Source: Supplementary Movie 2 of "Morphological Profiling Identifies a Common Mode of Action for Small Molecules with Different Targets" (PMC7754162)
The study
The authors use the cell painting assay, which turns images of stained cells into morphological fingerprints, to compare small molecules with the iron chelator deferoxamine. Selected reference compounds with different annotated targets are then followed in living human osteosarcoma U-2OS cells.

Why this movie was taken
It is one of a set of live-cell recordings, one per treatment, alongside a 0.3 % DMSO control. Here the cells received 0.37 µM doxorubicin, a DNA intercalating agent. Single panel: grey transmitted-light image with propidium iodide in red, a dye added to detect dead cells. IncuCyte S3 system, one image every 2 h; the printed clock runs from 0 h to 3 d 2 h (74 h). Scale bar 400 µm; field 1.75 x 1.29 mm.

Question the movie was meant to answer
How do cell growth, cell division, cell shape and cell survival develop over about three days in the presence of this compound?

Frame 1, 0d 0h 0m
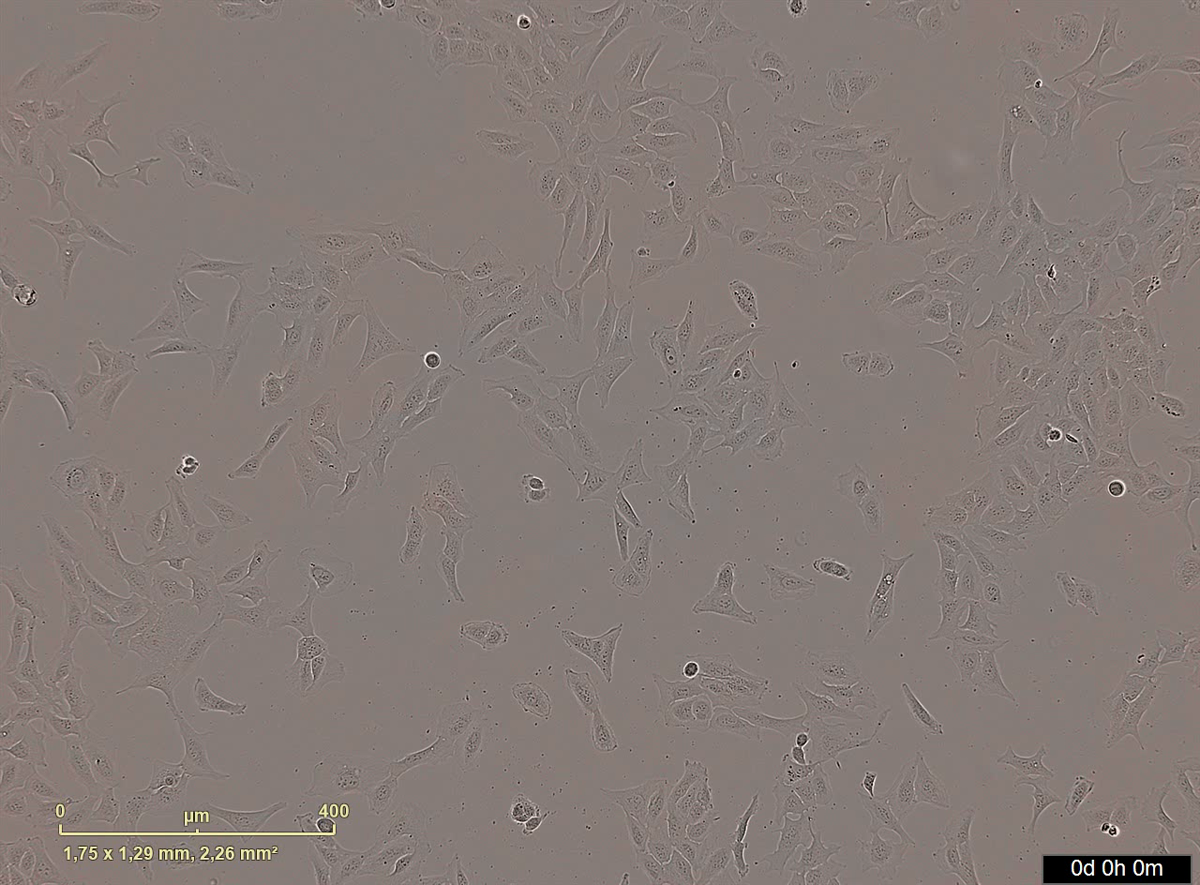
These are U-2OS cells, human osteosarcoma cells that grow attached to the dish, spread and crawl on it, and round up briefly at each division as they loosen their adhesions and build a spindle. In culture they typically double in roughly a day or a little more, so 74 h would give an unhindered population time for two to three divisions. Doxorubicin, the probable treatment, intercalates into DNA and traps topoisomerase II on cut strands. In other work, the resulting breaks activate checkpoint kinases and p53, which is wild-type in U-2OS, so that cells can arrest, often enlarged, or die (doxorubicin triggers apoptosis in U-2OS but not in p53-null MG63 cells, PMC8490387). The movie tests which outcome dominates. Propidium iodide enters only cells with leaky membranes and binds their nucleic acids, so it reports late death and misses early apoptosis.

At the start the population looks healthy and has room to grow: flat, polygonal or spindle-shaped cells form loose patches between large open areas, and their nuclei contain distinct nucleoli. A few smooth, round, refractile cells are probably in mitosis, and several close pairs of rounded cells may be finishing division, although a still image cannot exclude detached or dying cells. No cell shows clear propidium iodide uptake, but the DMSO control also lacks signal in its first image, so the dye may not be reporting yet. This is essentially the baseline before any drug response.

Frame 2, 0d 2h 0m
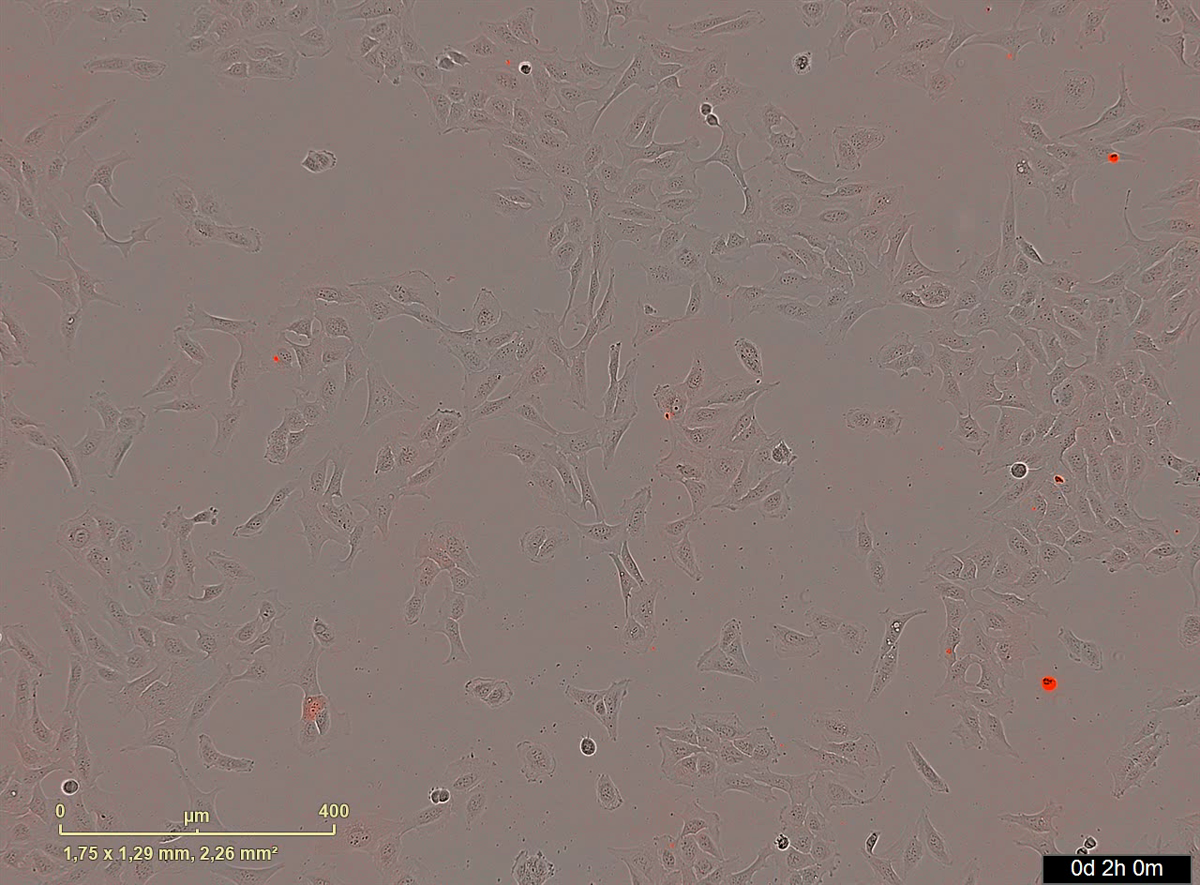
The population is still dividing two hours in. At least five cells or pairs that were rounded or freshly split at the start are now two flattening daughters each. The clearest is a close rounded pair that has become two flat cells with a sharp boundary between them; the smooth round cell beside the patch to its upper left has also divided, leaving a closely apposed pair with a ruffled outer edge. About ten other cells or pairs have newly rounded, so entry into mitosis has probably not stopped. Cells already in or near mitosis are probably past the point where new DNA breaks readily stop them. The whole field has shifted, so shared displacement is not migration.

Propidium iodide now strongly marks a few small, compact bodies, reporting leaky, dead cells or fragments. Most are probably cells that were already dying, now stained as the dye equilibrates: at least one dark body on the right seems to have been present, unstained, at the start, and a similar handful appears in the DMSO control at the same time. The flat cells keep their shape and nucleoli.

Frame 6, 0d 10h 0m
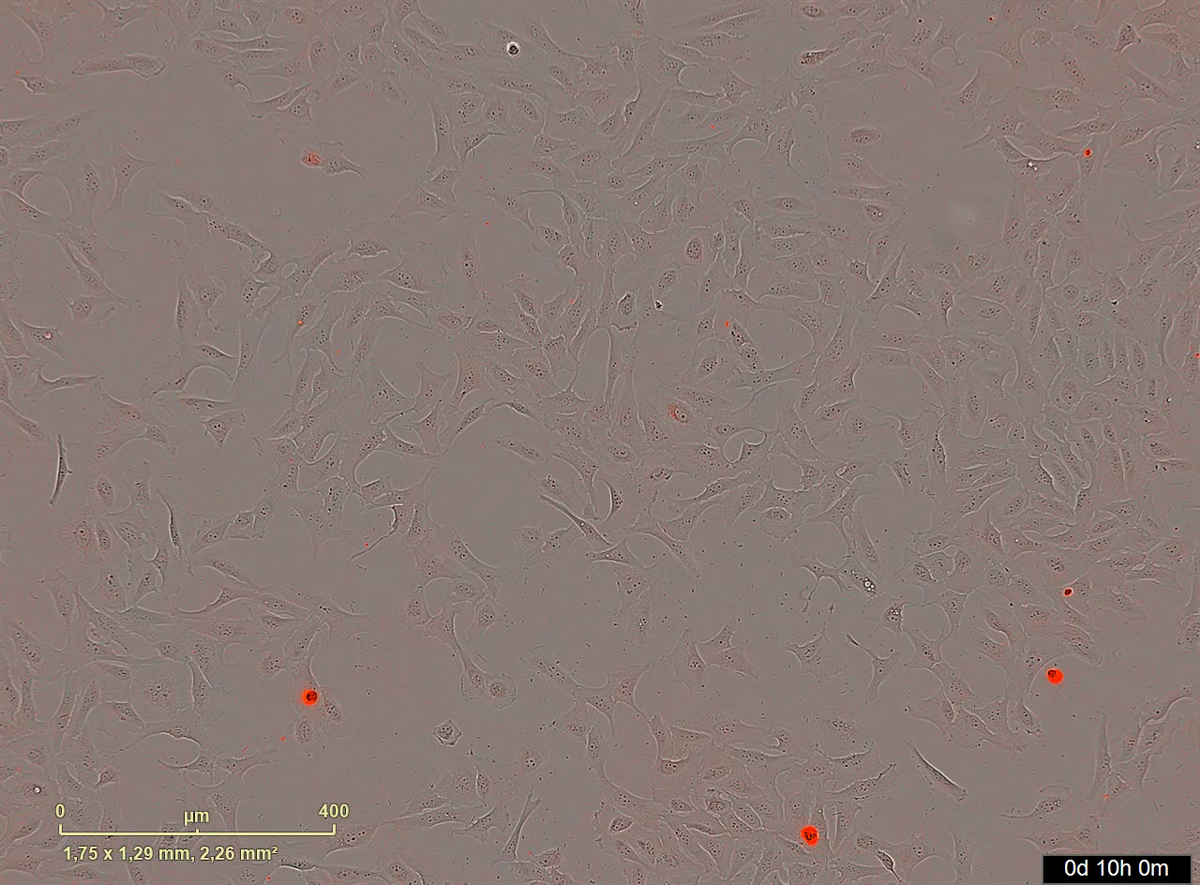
The population has largely stopped entering mitosis, while nearly all cells remain alive, attached and motile. About ten round, refractile cells were scattered across the field at 2 h; most disappeared by 4 h, few replaced them, and by 10 h hardly any remain. Cells already dividing probably finished, while those behind them were held back. This fits DNA damage activating ATM/ATR and the checkpoint kinases, which keep CDK1 inactive in G2, but CDK inhibition by roscovitine could look similar. One round, unstained cell near the top persists throughout, too long for normal mitosis, so it is probably stalled, dying or detached.

The flat cells keep crawling: they elongate, loosen the patches and partly fill gaps, so redistribution and spreading, rather than sustained division, probably explain the fuller cover.

Death is sporadic. A flat, weakly stained cell at lower left, already faintly positive at 2 h, rounds by 8 h and becomes strongly propidium iodide-positive; another stained cell appears at the bottom. Such rare losses need not be drug-induced.

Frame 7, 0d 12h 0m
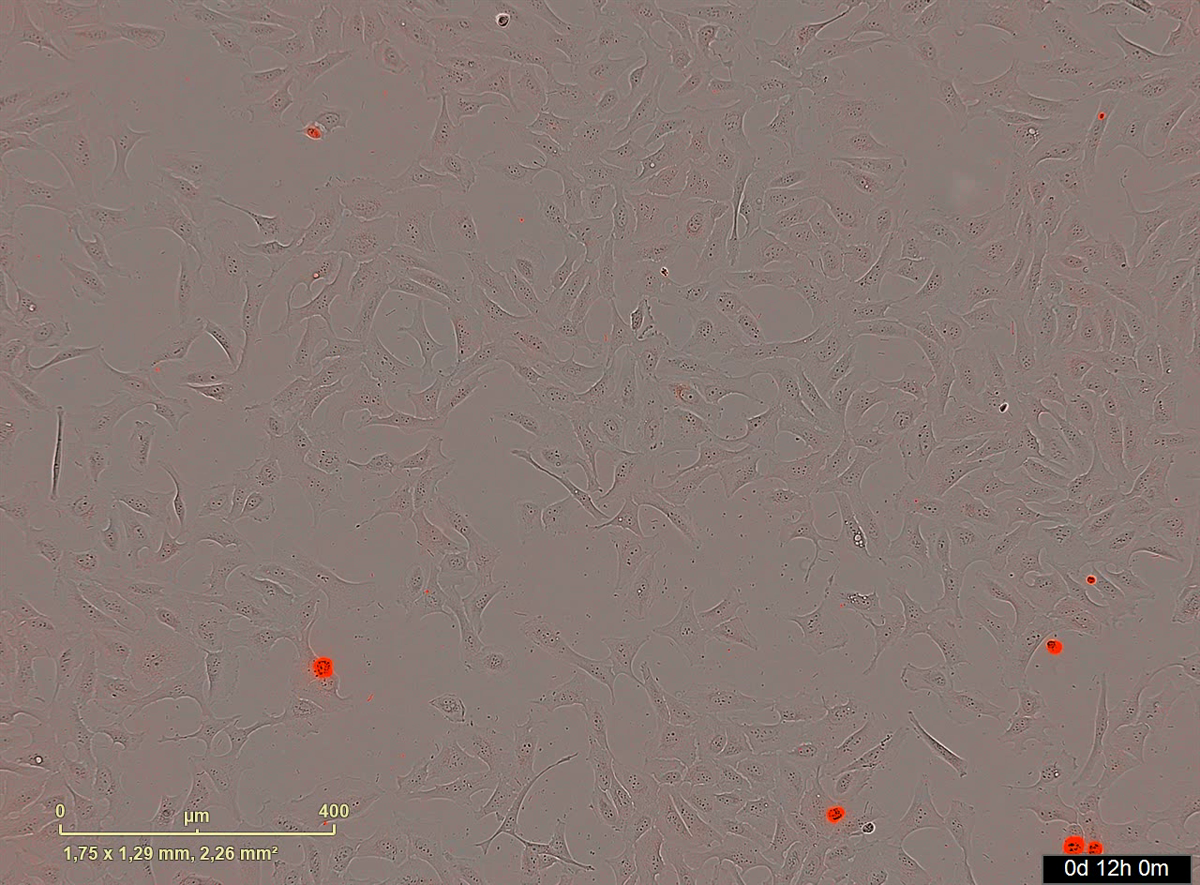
The division block is holding. Almost no smooth, rounded mitotic cells have appeared among the hundreds of flat, attached cells. Mitosis in U-2OS lasts roughly an hour, so two-hourly images miss some divisions, but the same sampling caught about ten rounded cells at 2 h. The arrested cells still crawl, extend processes and keep distinct nucleoli. A few are broadly spread, possibly the start of arrest with continued growth, although simple flattening would look alike.

Death remains occasional and proceeds cell by cell. A cell at upper left, flat and weakly propidium iodide-positive at 10 h, has now shrunk and stains more strongly, repeating the sequence seen earlier at lower left: leakage first, then collapse. That lower-left corpse has changed from a smooth ball to a larger, granular body, probably breaking down after membrane failure. The paired stained cells at the lower right edge are not evidence of new deaths, because the shifted field brought that area into view.

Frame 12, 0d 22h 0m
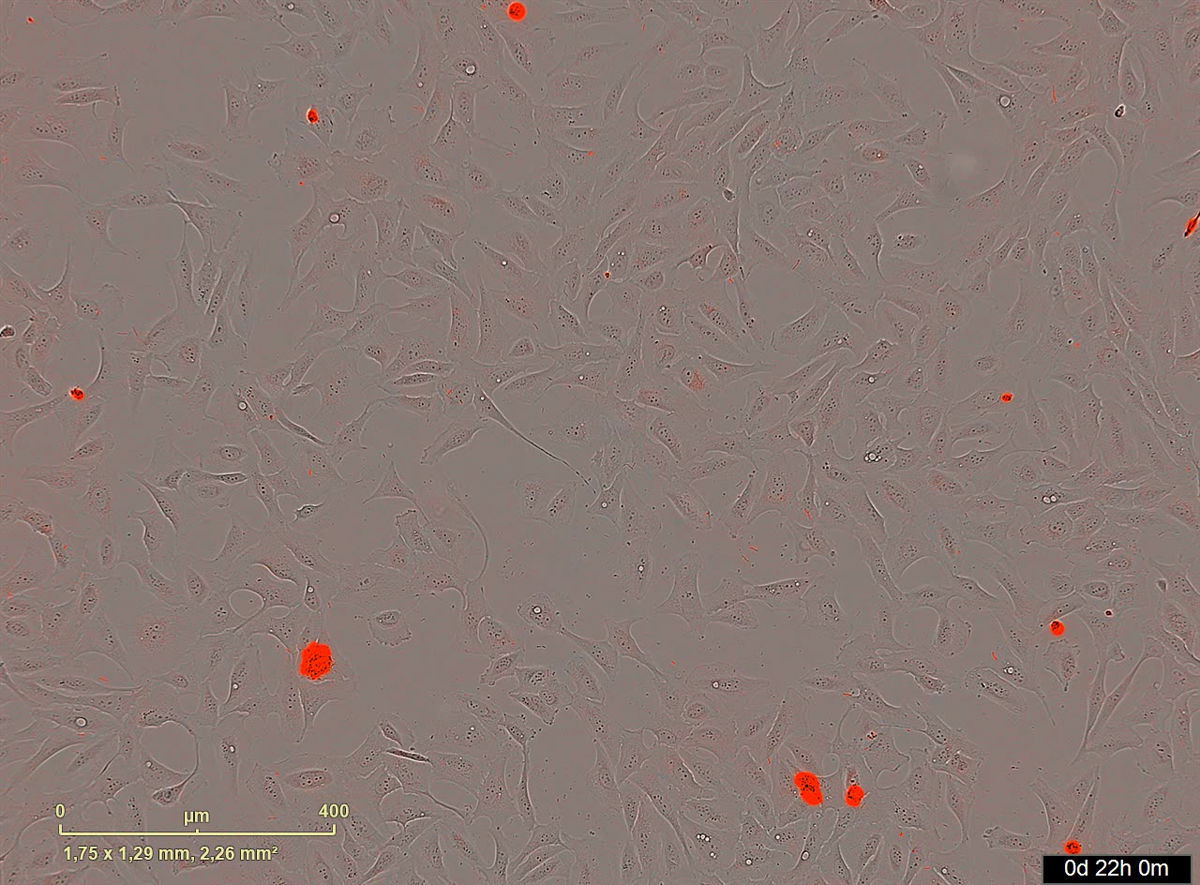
The population is still alive but has stopped expanding: hundreds of flat, nucleolated cells keep crawling and reshaping their processes, yet almost none round up smoothly to divide. After nearly one usual U-2OS cycle, open gaps persist and cells cover only a little over half of the field, whereas the DMSO control has filled about three quarters from a similar start, so the arrest is probably sustained rather than a brief pause. More cells now contain or carry clear, round refractile bodies, possibly vacuoles from stress, though attached debris could look alike.

Deaths accumulate slowly, still a small minority. A rounded cell beside the lower corpse stays unstained until 18 h, then takes up propidium iodide from 20 h; the long-lived round cell at the top probably did the same by 18 h. This order, rounding first and leakage later, fits apoptosis followed by secondary necrosis, and differs from the leakage-first deaths noted earlier. The lower-left corpse keeps swelling throughout, its stained area more than doubling between 12 and 22 h, probably as its loosening contents spread and bind dye.

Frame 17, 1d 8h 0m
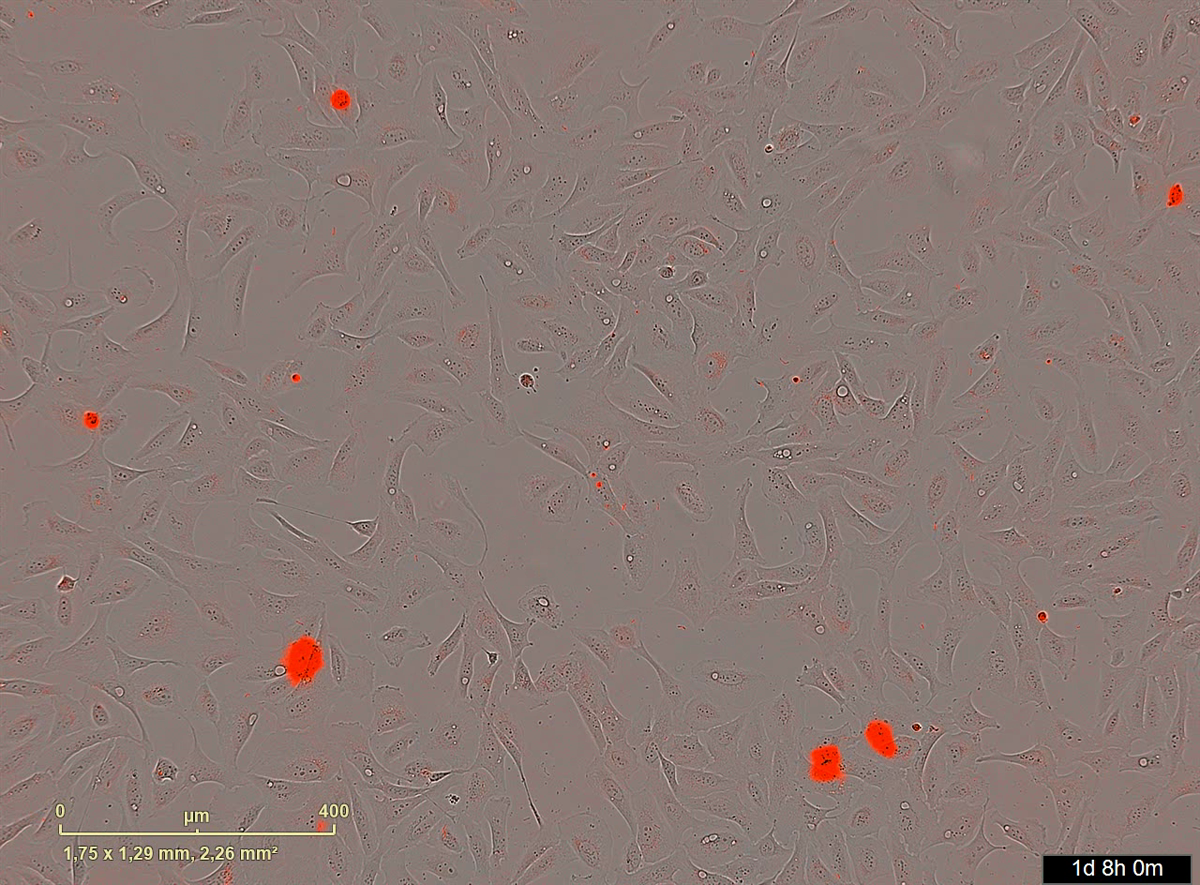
The arrest has now lasted beyond a usual U-2OS cycle without mass death. By 32 h the flat cells remain nucleolated, attached and motile, but cover and density have changed little and smooth mitotic rounding is still rare. Some cells look broader, consistent with growth uncoupled from division, though spreading alone could do this. Clear refractile bodies stay with several cells for hours as they move, making vacuoles somewhat more likely than loose debris.

Corpses take different courses. At lower right, the smaller of two propidium iodide-positive bodies expands steadily, to more than twice its 22 h area, and the lower-left corpse grows by about half over the same ten hours. Their leaked, dye-binding contents are probably spreading. The small corpse further right behaves differently: steady until 30 h, it loses most of its signal by 32 h, probably through nucleic acid degradation or loss. Beside the lower-right pair, small granular bodies without clear staining shift about, and one is weakly positive by 30 to 32 h. This could be another collapse before leakage, or only a fragment picking up dye.

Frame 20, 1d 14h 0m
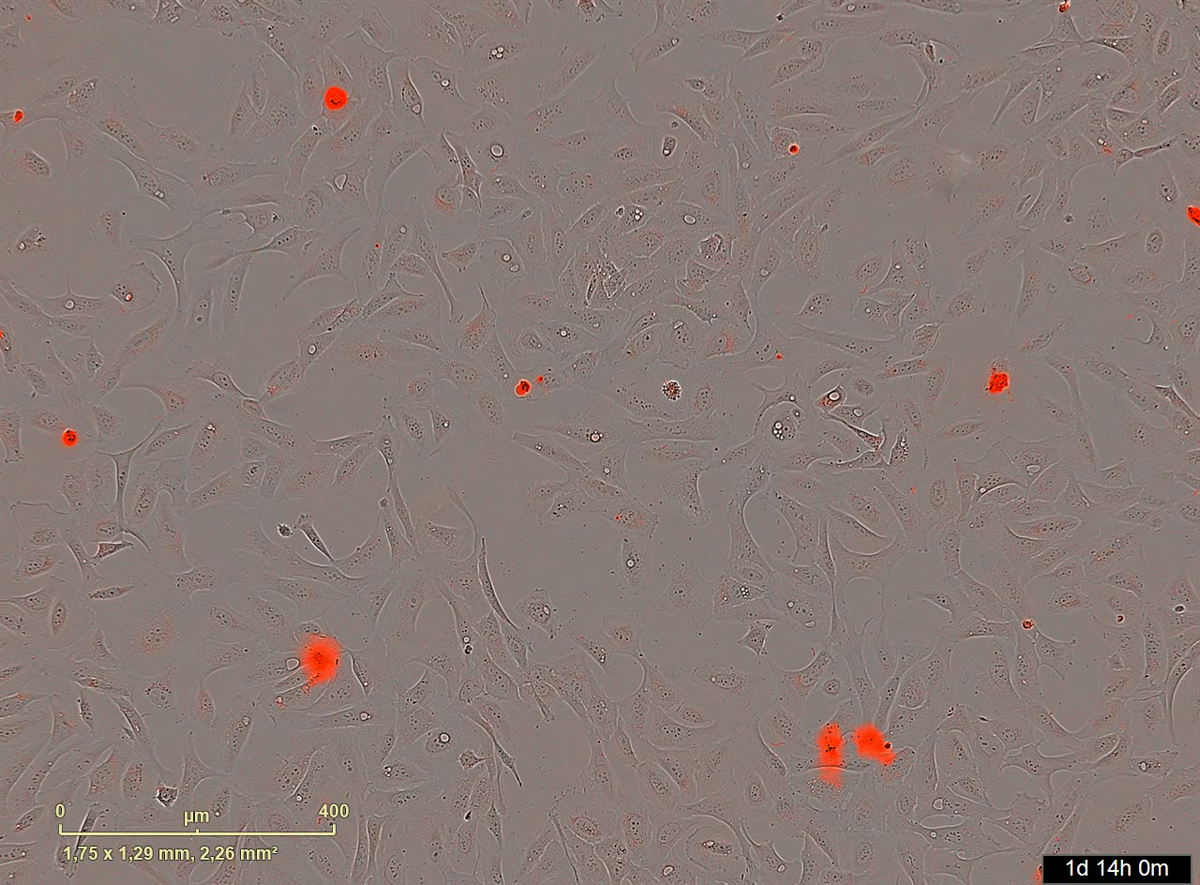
The arrested population persists, but death is becoming slightly more frequent and now mostly starts with collapse. The shrunken, granular body near the centre, unstained at 32 h, takes up propidium iodide from about 34 to 36 h and is strongly positive by 38 h. On the right, where a flat cell lay at 32 h, a body that is already collapsed and partly stained at 34 h becomes brightly positive. Another granular, rounded cell appears near the centre by 38 h, still unstained. This sequence fits apoptosis followed by membrane failure, perhaps as some cells fail to tolerate persistent DNA damage.

Most flat cells remain attached, motile and nucleolated, without an obvious gain in density. Several carry clusters of clear, probably vacuolar bodies. Above the lower-left corpse, a motile cell draws in its long tail and rounds at 34 h, but nucleoli stay visible in it, so this is not mitosis. By 36 to 38 h a slender cell and a small rounded one lie there. A second, elongated cell lay beside it at 34 h, so these are probably the same two neighbours with changed shapes, not the products of a division.

The large corpses become diffuse and paler by 38 h, probably as their nucleic acids disperse or degrade, although focus may contribute.

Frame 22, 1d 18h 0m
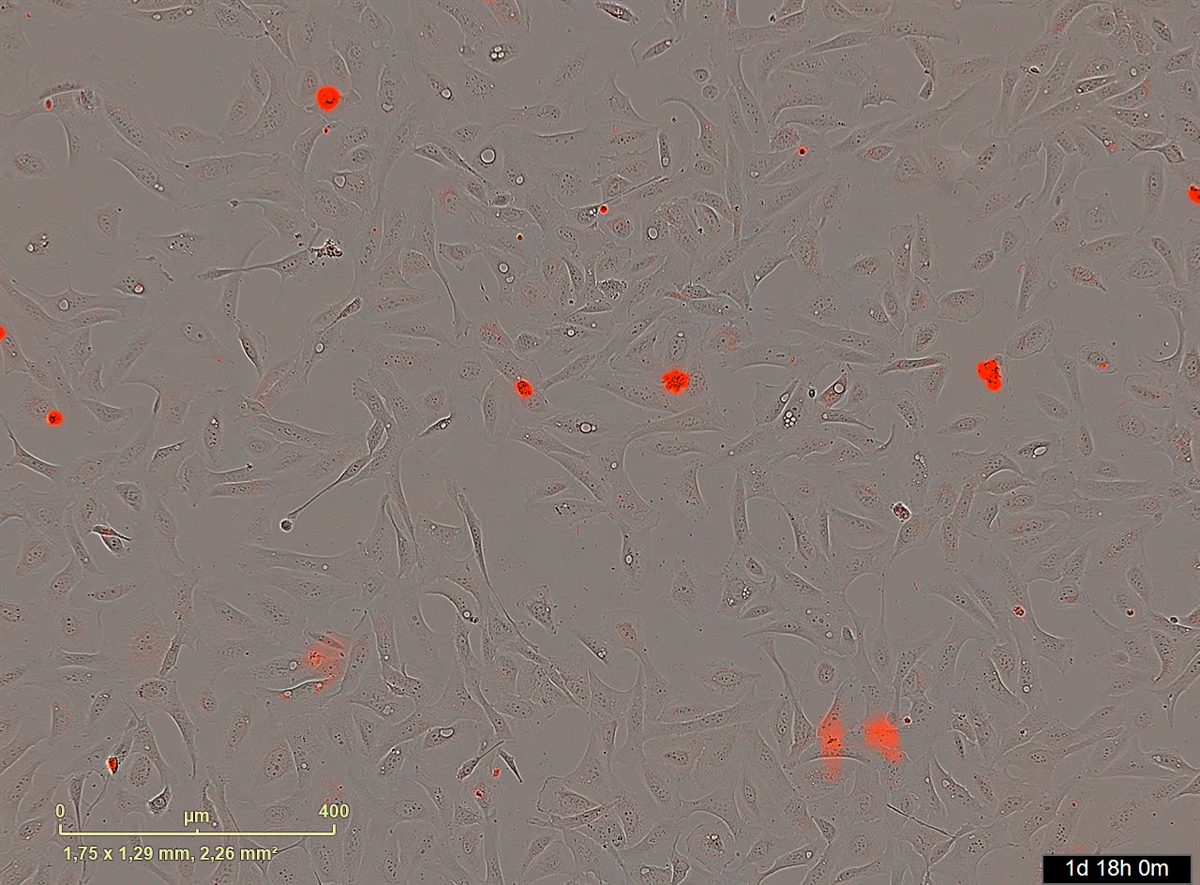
The arrest holds while individual cells keep dying, mainly by collapse followed by membrane failure. The granular, rounded cell near the centre, unstained at 38 h, admits some propidium iodide by 40 h and is broader and strongly positive by 42 h, so its membrane fails within about four hours. A new granular, rounded cell with little staining appears to its lower right by 42 h, where only flat cells lay at 40 h: collapse is fast and leakage lags. Another cell at upper left collapses into dark, unstained granules in the same interval. This supports apoptosis with secondary necrosis, although caspase activity is not measured.

Above the lower-left corpse, the slender cell moves away and by 42 h stretches a fine trailing process that meets the small rounded body. That body is close to 20 µm across, the size of a whole rounded cell, so this is probably a contact between neighbours.

The lower-left corpse fades sharply and the lower-right pair more gradually. Neighbouring flat cells stay sharp, so dispersal or degradation of nucleic acids explains this better than focus. Most cells remain attached and nucleolated, many with vacuole-like bodies, without obvious mitotic rounding or expansion.

